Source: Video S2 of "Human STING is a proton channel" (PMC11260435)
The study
The authors ask how activation of STING, a receptor for cyclic dinucleotides, is linked to changes in organelle pH and to downstream responses, using pH sensors in living human cells and purified protein in liposomes.

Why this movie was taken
To follow STING and a Golgi pH sensor together, at the level of single vesicles. Human BJ1 fibroblasts (hTert-BJ1), with their own STING knocked out according to the text, overexpress wild-type STING fused to miRFP680. They also carry a two-colour sensor targeted to the cis/medial Golgi by fusion to MGAT: SEP, which gets brighter as pH rises, and mRuby3, which is insensitive to pH. Cells are stimulated with 1 µM diABZI, a STING agonist. Three panels show the same field: SEP (left, orange), mRuby3 (middle, blue), STING-miRFP680 (right, purple). Live super-resolution Airyscan imaging, one frame every 5 min from 0 to 30 min (printed clock). Scale bar 5 µm.

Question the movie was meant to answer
After the agonist is added, do the pH sensor signal and the distribution of STING change, and how do they relate to each other in space and time?

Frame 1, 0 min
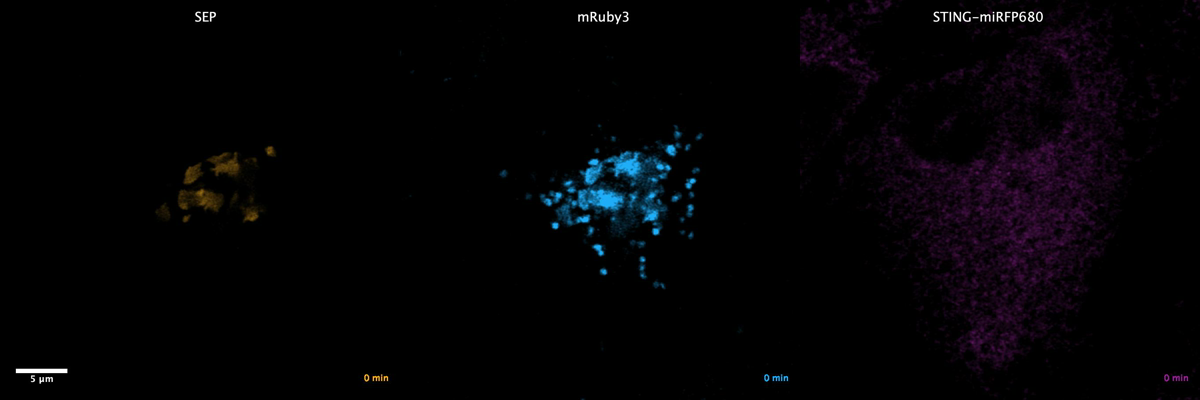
STING sits at rest in the endoplasmic reticulum, and the Golgi holds its normal acidic lumen. STING-miRFP680 is spread as a fine, dim meshwork through the cytoplasm, with no obvious concentration over the Golgi. It also covers part of the nuclear region, so this optical section probably grazes ER above or below the nucleus. The spread fits what is known from other work: without ligand, STING stays in the ER as a dimer, and a cyclic dinucleotide or a mimic such as diABZI drives its oligomerization and export to the Golgi. There it recruits and activates the kinase TBK1 at the trans-Golgi network (PMC8184970) before moving on to post-Golgi vesicles.

The Golgi is read by the MGAT-targeted sensor. mRuby3 marks where the sensor is, here juxtanuclear stacks plus many scattered puncta. SEP, largely quenched by acid, is dim and confined mostly to the stacks. Most puncta carry mRuby3 with little or no SEP, so they are probably more acidic, perhaps endolysosomes that have received sensor, although their small sensor content could also leave SEP below detection.

Golgi pH normally reflects a balance between proton pumping by the V-ATPase and proton leak out of the lumen (PMC8429400). The experiment asks whether activated STING shifts that balance: whether SEP rises relative to mRuby3, and whether it does so in the same membranes, and at the same time, that STING arrives.

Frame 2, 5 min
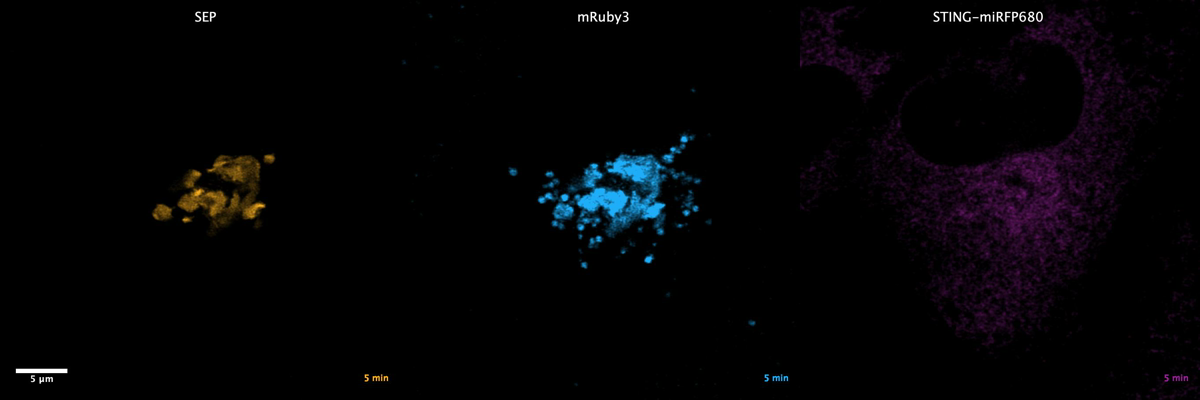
The Golgi lumen is probably already losing acidity as the first STING begins to leave the ER. SEP brightens sharply and over a larger area of the stacks, about 2.6-fold in total, while total mRuby3 rises only about a quarter. Where mRuby3 is equally bright in the two frames and not saturated, SEP is still about 1.5 to 1.6 times brighter. More Golgi in the optical section can explain part of the gain but not this. The section has shifted, because the nuclear outline has sharpened, so it may now pass through Golgi membranes with a different resting pH; one frame cannot exclude that.

Most STING-miRFP680 is still in the ER meshwork, but it is now denser beside the nucleus, in the region the sensor occupies: about twice the surrounding ER, against 1.4 times at rest. No discrete STING vesicles are visible. This would fit diABZI-bound STING oligomerizing and entering COPII-dependent export, a route known from other work, although ER lying around the Golgi could contribute. If both readings hold, little STING has reached the Golgi by the time SEP rises.

Most scattered puncta have moved or been replaced and still lack SEP, so there is no sign that they have become less acidic.

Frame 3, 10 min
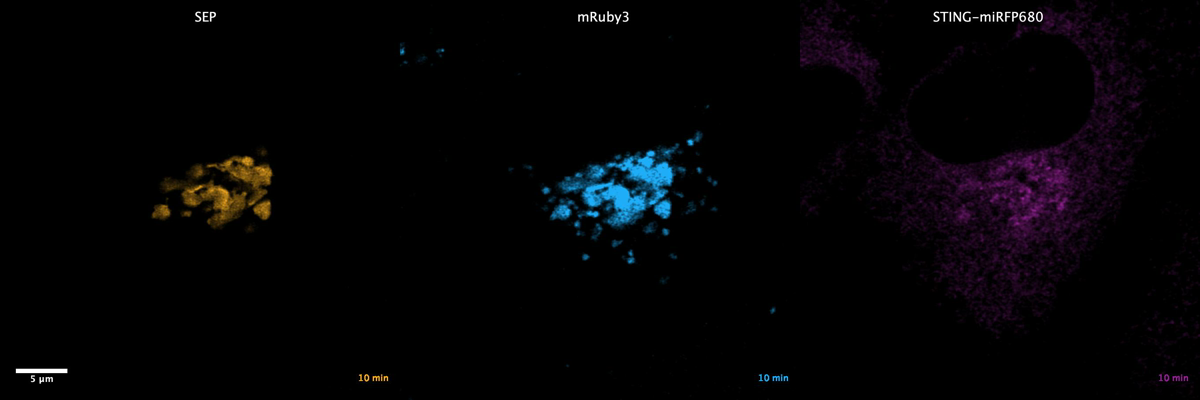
STING is now gathering at the Golgi. Beside the nucleus, STING-miRFP680 has condensed from a vague haze into brighter patches and short strands across the area the Golgi sensor occupies, while much of the ER meshwork remains. This makes the faint enrichment at 5 min more likely to have been the first arrivals than ER lying around the Golgi. Agonist-bound STING is probably being exported from the ER and held in Golgi or ER-Golgi intermediate membranes; it has not yet formed obvious separate vesicles.

SEP is again brighter and more continuous through the stacks, though the step is smaller than in the first 5 min. Total mRuby3 does not rise with it, and SEP is higher at equal, unsaturated mRuby3, so extra sensor in the section is an unlikely cause. The lumen has probably lost more acidity where STING accumulates. Most scattered mRuby3 puncta still lack SEP, so any change is confined to the stacks. The straight edge shared by both sensor signals is probably an imaging artefact, not Golgi remodelling.

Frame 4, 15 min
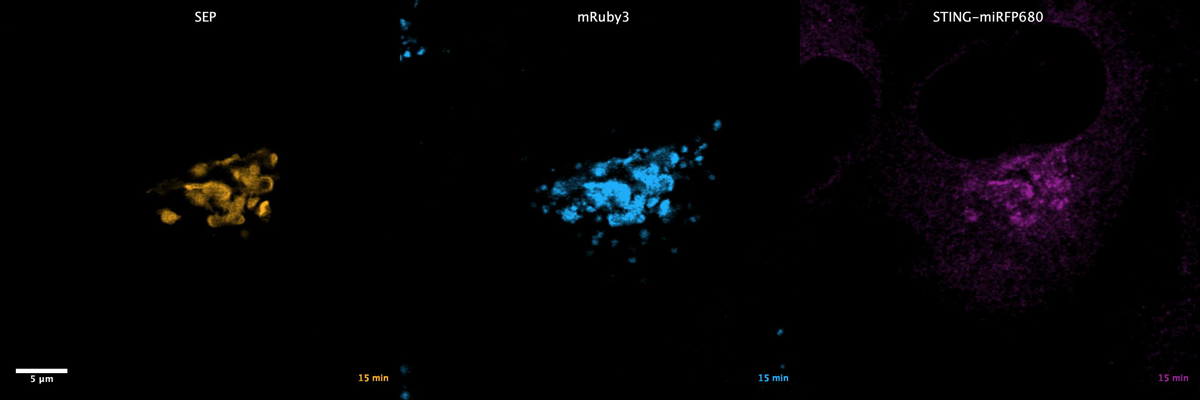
STING is now concentrating in the Golgi membranes themselves. STING-miRFP680 forms brighter, better defined patches and curved strands that repeat much of the SEP pattern, including the separate body at the edge of the stacks away from the nucleus. The ER meshwork looks thinner, as expected if agonist-bound STING is leaving it faster than it is replaced. The cell's total STING signal hardly changes over these 5 min, which favours movement from ER to Golgi over bleaching.

In these STING-rich stacks, SEP is brighter along ribbons and rounded, ring-like profiles, while mRuby3 shows no matching overall gain. The change since 10 min is small, but it keeps the earlier loss of luminal acidity and adds to it, as expected if proton leak exceeds V-ATPase pumping until a new balance is reached. Partly saturated mRuby3 prevents a firm ratio in the brightest membranes. The ring-like profiles could be curved or swelling cisternae.

Most scattered mRuby3 puncta still lack both SEP and clear STING, so the response remains at the Golgi, with no obvious STING vesicles leaving it yet.

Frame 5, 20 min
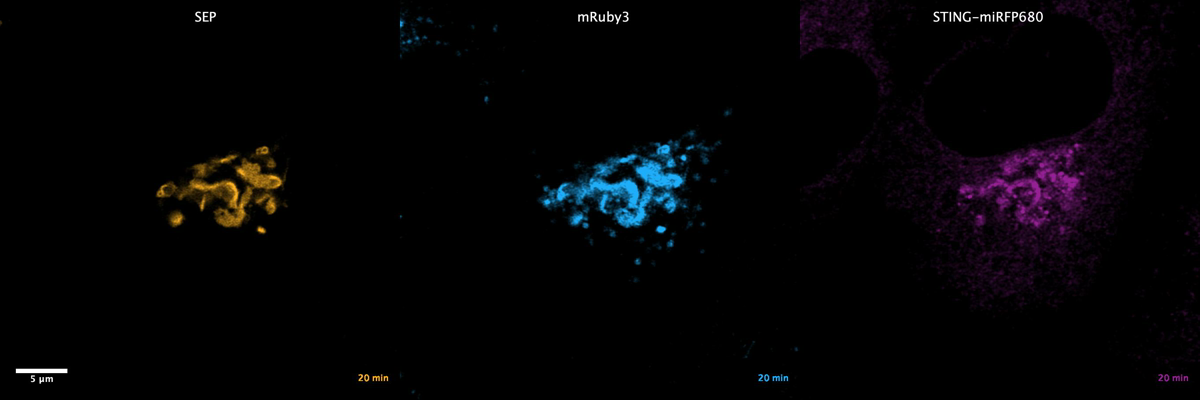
STING has now largely shifted its balance from ER to Golgi: STING-miRFP680 is brighter in curved ribbons and small bright dots beside the nucleus, about four times the surrounding ER, and the ER meshwork has thinned further. Continued export probably feeds this build-up. Nearly all the dots lie on membranes that also carry SEP, so they are more likely STING-rich patches of Golgi, or cisternae cut in cross-section, than carriers that have left it.

The same membranes become slightly brighter in SEP while mRuby3 across the stacks stays about the same. The lumen has therefore probably lost a little more acidity, since more sensor in the section cannot easily explain the gain. Small ring-shaped bodies at the nuclear side and at one end of the stacks carry SEP and mRuby3, with STING in the same places, so the change may extend to individual vesicle-like compartments. Their hollow outlines suggest membrane around a swollen lumen.

The Golgi has opened into loops and separate pieces, by remodelling or a slight focus shift. Most outlying mRuby3 puncta still lack SEP and clear STING, arguing against a cell-wide loss of acidity.

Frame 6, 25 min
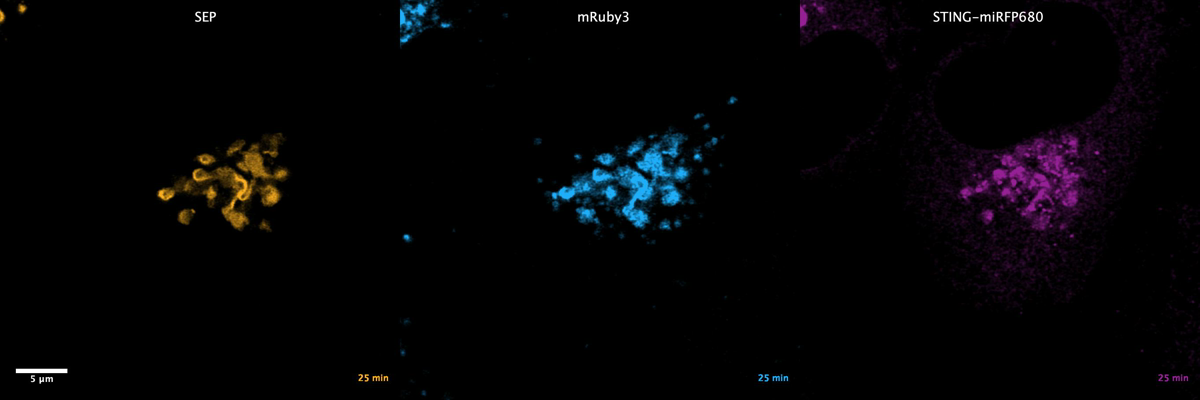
The Golgi is opening further from joined ribbons into rounded bodies, and STING is now concentrated on them. Over these 5 min the long joined cisternae have partly given way to separate bodies mostly about 1 to 2 µm across, with one bent strand left in the centre and some bodies still joined. STING-miRFP680 brightens in matching bodies as the ER meshwork dims further, so STING's move out of the ER probably continues. Bodies this large are more likely swollen or vesiculating cisternae than ordinary transport vesicles; in another human cell line, STING's arrival swells the Golgi stacks (PMC10897221).

Small STING dots now also appear between and outside these bodies without clear SEP: about a quarter of the dots, against fewer than a tenth at 20 min. About half of these also lack clear mRuby3, so they could be the first STING carriers to separate from MGAT-bearing cisternae, though single frames cannot show budding.

SEP persists in most large bodies, with bright rims on several, while mRuby3 is less saturated. Their lumens therefore probably remain less acidic, though SEP varies between bodies. Proton leak where STING accumulates would explain this, and osmotic imbalance could cause the swelling; neither is shown directly. Small outlying mRuby3 puncta still lack SEP.

At the field edge, a neighbouring cell now shows SEP, stronger mRuby3 and a STING patch together, suggesting a similar response, although its Golgi may simply have moved into view.

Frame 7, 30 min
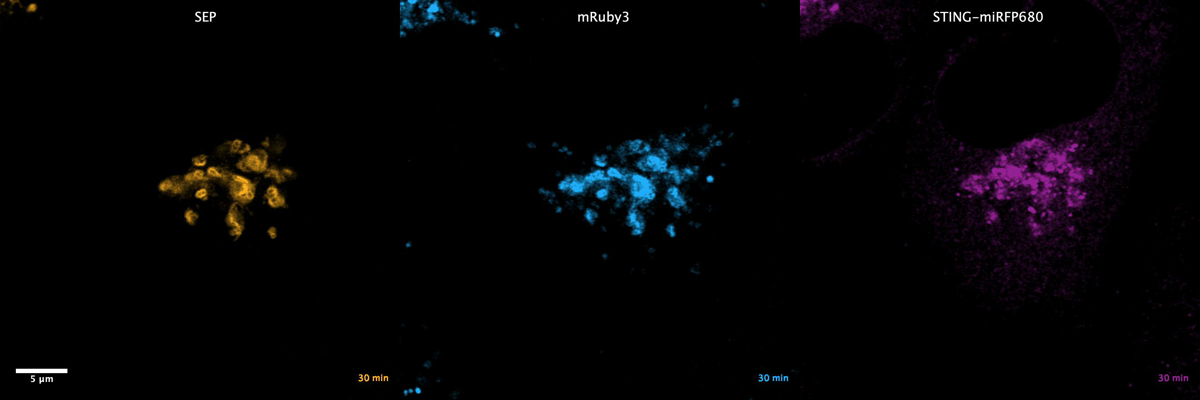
STING remains concentrated on the remodelled Golgi, and its lumens have not regained their acidity. STING-miRFP680 is somewhat denser in the cluster, about six times the surrounding ER, but the total gathered there has barely grown since 25 min, so net arrival is probably slowing. Small bright dots without a clear SEP partner persist between and around the larger bodies. They could be STING carriers leaving cisternae that retain the MGAT sensor, though single frames cannot show budding.

The central bent strand has given way to a compact rounded body, probably by continued vesiculation, although it could have turned in the section. Several bodies now enclose or consist of small rings about 1 µm or less across, as expected if cisternae are breaking into rounded, hollow compartments. Total SEP holds steady while mRuby3 falls by about a seventh. SEP is therefore high for the sensor present, though loss of mRuby3 by bleaching would raise that ratio without a further pH change. An outlying punctum bright in mRuby3 has no SEP, so sensor abundance alone does not produce the SEP signal.

Across 30 min, SEP rose in the membranes where STING gathered, but its largest step came by 5 min, when only about a quarter of the final STING excess was there. That fits a proton leak needing little STING, but reduced V-ATPase pumping or the early focus shift could contribute; this movie cannot separate them.

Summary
STING at rest lies in the ER, while the V-ATPase keeps the Golgi lumen acidic against proton leak. At 0 min STING-miRFP680 was a diffuse meshwork and SEP was dim over mRuby3-marked stacks. After diABZI, SEP made its largest step by 5 min, rising even where mRuby3 was unchanged, when STING was only modestly enriched beside the nucleus. STING gathered over the Golgi by 10 min, repeated much of the SEP pattern by 15 min and climbed to about six times the surrounding ER by 30 min. The ER meshwork thinned while the cell's total STING signal stayed nearly constant after 5 min, consistent with export rather than bleaching. SEP rose more slowly to 20 min and then held, without a matching mRuby3 gain, so the lumen probably lost acidity and did not regain it. From 20 to 30 min joined ribbons partly gave way to rounded, often hollow bodies bearing STING, and from 25 min small SEP-poor STING dots appeared among them. Most outlying mRuby3 puncta still lacked SEP. The STING gathered at the Golgi was levelling off by 30 min.

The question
Both change, in largely the same membranes but not with the same time course. STING moves from the ER meshwork to the Golgi (0, 10 and 15 min), then concentrates on rounded bodies (25 and 30 min). More than half of the SEP rise is present by 5 min, with only about a quarter of the final STING excess. Most puncta without clear STING stay SEP-dark.

The movie answers the question partly. Redistribution and spatial overlap are clear. The pH rise is likely but not calibrated: mRuby3 partly saturates, the focus shifts in the first 5 min, and both signals have already begun to change by the second frame, so their order is open. The companion movie supplies controls in other cells: the SEP/mRuby3 ratio stays low with DMSO, rises strongly with diABZI by 20 min and stays low when C53 is added. That ties the change to the agonist. C53 binds STING's transmembrane pore but, given from the start, also blocks STING's traffic to the Golgi (PMC10897221), so neither movie alone separates proton leak through STING from reduced pumping.

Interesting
SEP rises early relative to STING accumulation. A small amount of active STING in the Golgi could be enough to leak protons, or the focus shift could have exaggerated the first step; the companion movie shows little ratio change at 10 min, in other cells. Confidence is moderate for an early rise and low for its size. Imaging every few seconds in three dimensions, at graded STING levels, would test it.

The Golgi changes from ribbons into rounded bodies with bright rims and hollow centres (20 to 30 min). Ion and water entry accompanying proton leak could swell cisternae, or STING traffic could vesiculate them; STING's arrival also swells Golgi stacks in another human cell line (PMC10897221). The shape change is fairly certain, the swelling moderately so. Volume imaging or electron microscopy, with osmotic or V-ATPase manipulation, would test this.

About a quarter of the small STING dots at 25 and 30 min have no clear SEP partner. They could be carriers that leave the MGAT sensor behind, or acidic compartments that quench it; many also lack mRuby3, which favours the first. In other cells a trans-Golgi pH sensor shows pH-elevated Golgi-derived vesicles after STING activation (PMC11874320). Confidence is low from single frames. Faster imaging with trans-Golgi, endosomal and lysosomal markers would distinguish these.

Outlying mRuby3 puncta stay SEP-dark and become fewer, especially away from the nucleus. They may be acidic endolysosomes, and their loss could reflect altered traffic or simply focus. The SEP darkness is fairly certain, the cause of the loss uncertain. LAMP1 co-imaging in three dimensions, with bafilomycin or nigericin calibration, would test both.

